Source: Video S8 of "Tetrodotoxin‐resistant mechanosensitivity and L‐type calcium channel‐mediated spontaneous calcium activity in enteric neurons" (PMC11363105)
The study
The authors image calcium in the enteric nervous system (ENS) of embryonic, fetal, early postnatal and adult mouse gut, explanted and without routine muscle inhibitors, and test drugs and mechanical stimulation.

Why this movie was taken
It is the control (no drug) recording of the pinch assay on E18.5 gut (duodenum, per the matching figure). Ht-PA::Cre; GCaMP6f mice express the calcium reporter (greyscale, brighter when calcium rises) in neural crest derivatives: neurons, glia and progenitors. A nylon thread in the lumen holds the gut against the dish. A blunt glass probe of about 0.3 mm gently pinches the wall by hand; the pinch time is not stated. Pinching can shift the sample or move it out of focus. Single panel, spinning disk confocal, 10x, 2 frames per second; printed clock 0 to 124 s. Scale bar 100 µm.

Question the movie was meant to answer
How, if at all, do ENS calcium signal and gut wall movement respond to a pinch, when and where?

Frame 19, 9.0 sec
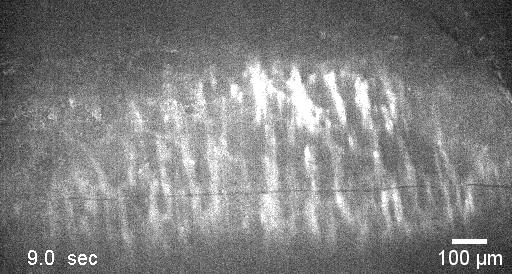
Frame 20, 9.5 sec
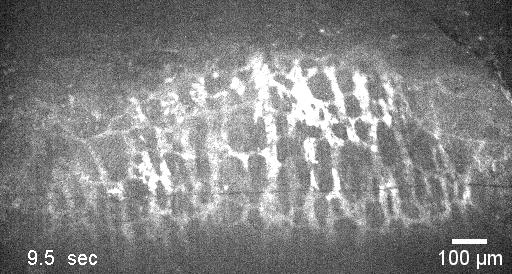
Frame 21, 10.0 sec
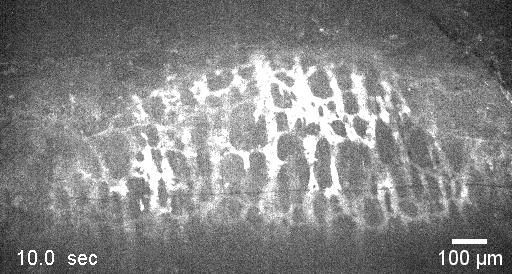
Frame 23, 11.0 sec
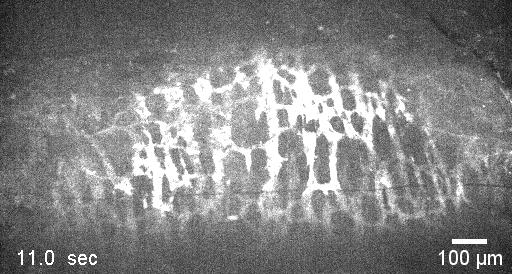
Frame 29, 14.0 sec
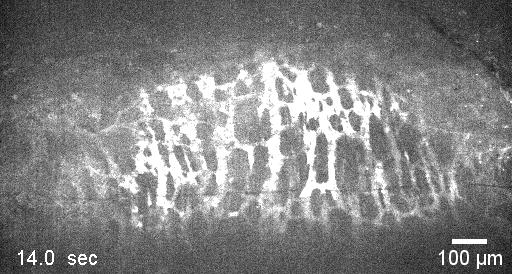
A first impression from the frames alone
Two separate ganglion territories switch on almost together, leaving dimmer network between them. Seen: the first group flares at 9.0 s, the distant group is bright by 9.5 s, and the stretch between them fills in only partly, later. A signal passing from neighbour to neighbour should light the middle first. Inference: either the pinch distorts the wall at two places (under the probe, and where the wall is trapped against the thread or dish), or long axons skip the middle. The wall moves away from the edge that flares first, which suits probe contact on that side and a counter-pressure site elsewhere. Known: another E18.5 gut from this study responds in tetrodotoxin, which favours distortion. Blur at 9.0 s could hide an earlier start in the second group.

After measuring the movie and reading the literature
A gut pinch lights nerve patches that merge
In one pinch of a late-fetal mouse gut, two parts of the nerve network brightened within half a second of each other and were joined by lit network one to two seconds later, but the break between them was only about 60 micrometres, so the movie does not show a signal jumping across a silent stretch.

Tests that would decide the cause cannot be run: strain at the moment of contact is out of focus, the probe is not visible, and no drug was tried on this gut. What follows concerns one pinch.

The pinch falls around 8.0-9.0 s; the network blurs, shifts and is sharp again at 9.5 s. The first reader saw one group flare along the upper edge, a second appear lower left, and dimmer network between.

Two separate groups are real. At 9.5 s, 37 of 48 nodes in the first group and 11 of 22 in the second had reached half of their plateau, against 6 of 14 in the middle. At that threshold the groups are separate at 9.5 and 10 s and join between 10.5 and 12 s. The first leads the second.

The gap is much smaller than implied. A strip along the upper edge lights early (4 of 5 nodes), and so does the upper-left network it leads towards (7 of 10). The longest unlit run on the best path is about 60 µm, and about 20 µm at a lower threshold. The middle as a whole is not significantly later than the second group. The second group may have started in the blurred 9.0 s frame. So a fast relay through the network is not excluded, and the first reader's argument against it fails at this frame rate.

The strain map gives one centre, at the first group, and no excess at the second, although the method recovers an imposed stretch there. That gives no support for a second contact site, but out-of-plane compression is invisible. Strain predicts timing only weakly.

Other guts differ. With 2-APB, three clusters become two, then one. With GdCl3 clusters do not merge; with TTX the field is one cluster at the first sharp frame; nicardipine cannot be counted cleanly but shows a ring during the push. Only one of four drug guts repeats the sequence.

The likeliest account, inferred, is uneven deformation by one broad push, with each ganglion responding to its own deformation, as shown directly in adult mouse ganglia (PMC3388088). Relay is a serious rival because synaptic-block solution abolished the E14.5 response. Figure 4c prints the patchy pattern after the groups have joined, without comment. What is left as new is a short onset map of one fetal pinch, not evidence for signals skipping the middle.

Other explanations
1. Fast relay through the network, chemical or glial (about 30%). For: lit upper strip, break only about 60 µm, or 20 µm at 30% threshold; A leads B; synaptic-block solution abolishes the E14.5 response. Against: A and B are separate components at 9.5-10 s; 2-APB gut starts in separate clusters; TTX resistance. A front covering 300-500 µm in 0.5-1 s cannot be resolved at 2 frames/s.
2. Two-site distortion, probe plus counter-pressure (about 10%). For: the two strongest groups. Against: frame 19-21 strain has one centre, at A (longitudinal 10-14% relative to 13-15 s); B 2-3%, like the middle. The method recovers about 80% of an imposed 6-11% strain at B. Not excluded: out-of-plane compression and frame 18 are invisible, and the A value partly equals the pre-pinch spacing (8%), so may be later shortening.
3. Rim effect of one probe (about 5%). For: nicardipine gut shows a bright ring, dim centre, about 235 µm radius during the push. Against: ring fit in this movie is incomplete, its centre moves and it was chosen by search; focus could darken the nicardipine centre.
4. Long axons skipping the middle (about 5%). Untested; TTX resistance argues against spike dependence.
Focus change alone is rejected as the cause of the brightness: it lasts over 5 s in sharp frames while control ROIs stay within a few levels.

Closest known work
Nearest: PMC3388088 (passages opened, Mazzuoli and Schemann 2012), adult mouse myenteric ganglia: direct response unchanged in low Ca/high Mg, scaled to deformation of the home ganglion; one injection deformed up to 10 ganglia by different amounts. Same: uneven deformation can give uneven response. Differs: adult, dissected, voltage dye, single ganglia. Left as new: the 1-2 s onset map of one pinch across a fetal network.
PMC11363105 (source, opened): same movie; reports the rise and prints the patchy frame, no space-time analysis.
PMC4602087 (passages opened, review): compression- and tension-sensitive enteric neurons respond directly during synaptic blockade. No fetal map.
PMC4639702 (passages opened): adult colon network calcium imaging with motion tracking; no local pinch map in what I read.
PMC4569744 (search abstract only): cultured neurons respond to neurite and soma deformation.

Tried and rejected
My first draft said a lit strip already joined the two groups at 9.5 s. The connectivity test contradicts that at half of plateau, and I withdraw it; what stands is that the break is about 60 µm, not 300 µm. Rigid registration on raw intensity was unreliable; replaced by contrast-normalised rigid plus local flow. Half-rise times at frame 19 are partly artefactual, so fractions at 9.5 s and coarse ROI means were used. The scale bar count in a check (60 px) was wrong; a check gives 35 px. Ring model not convincing. Strain method tested with a synthetic stretch. Raw-threshold connectivity uninformative.

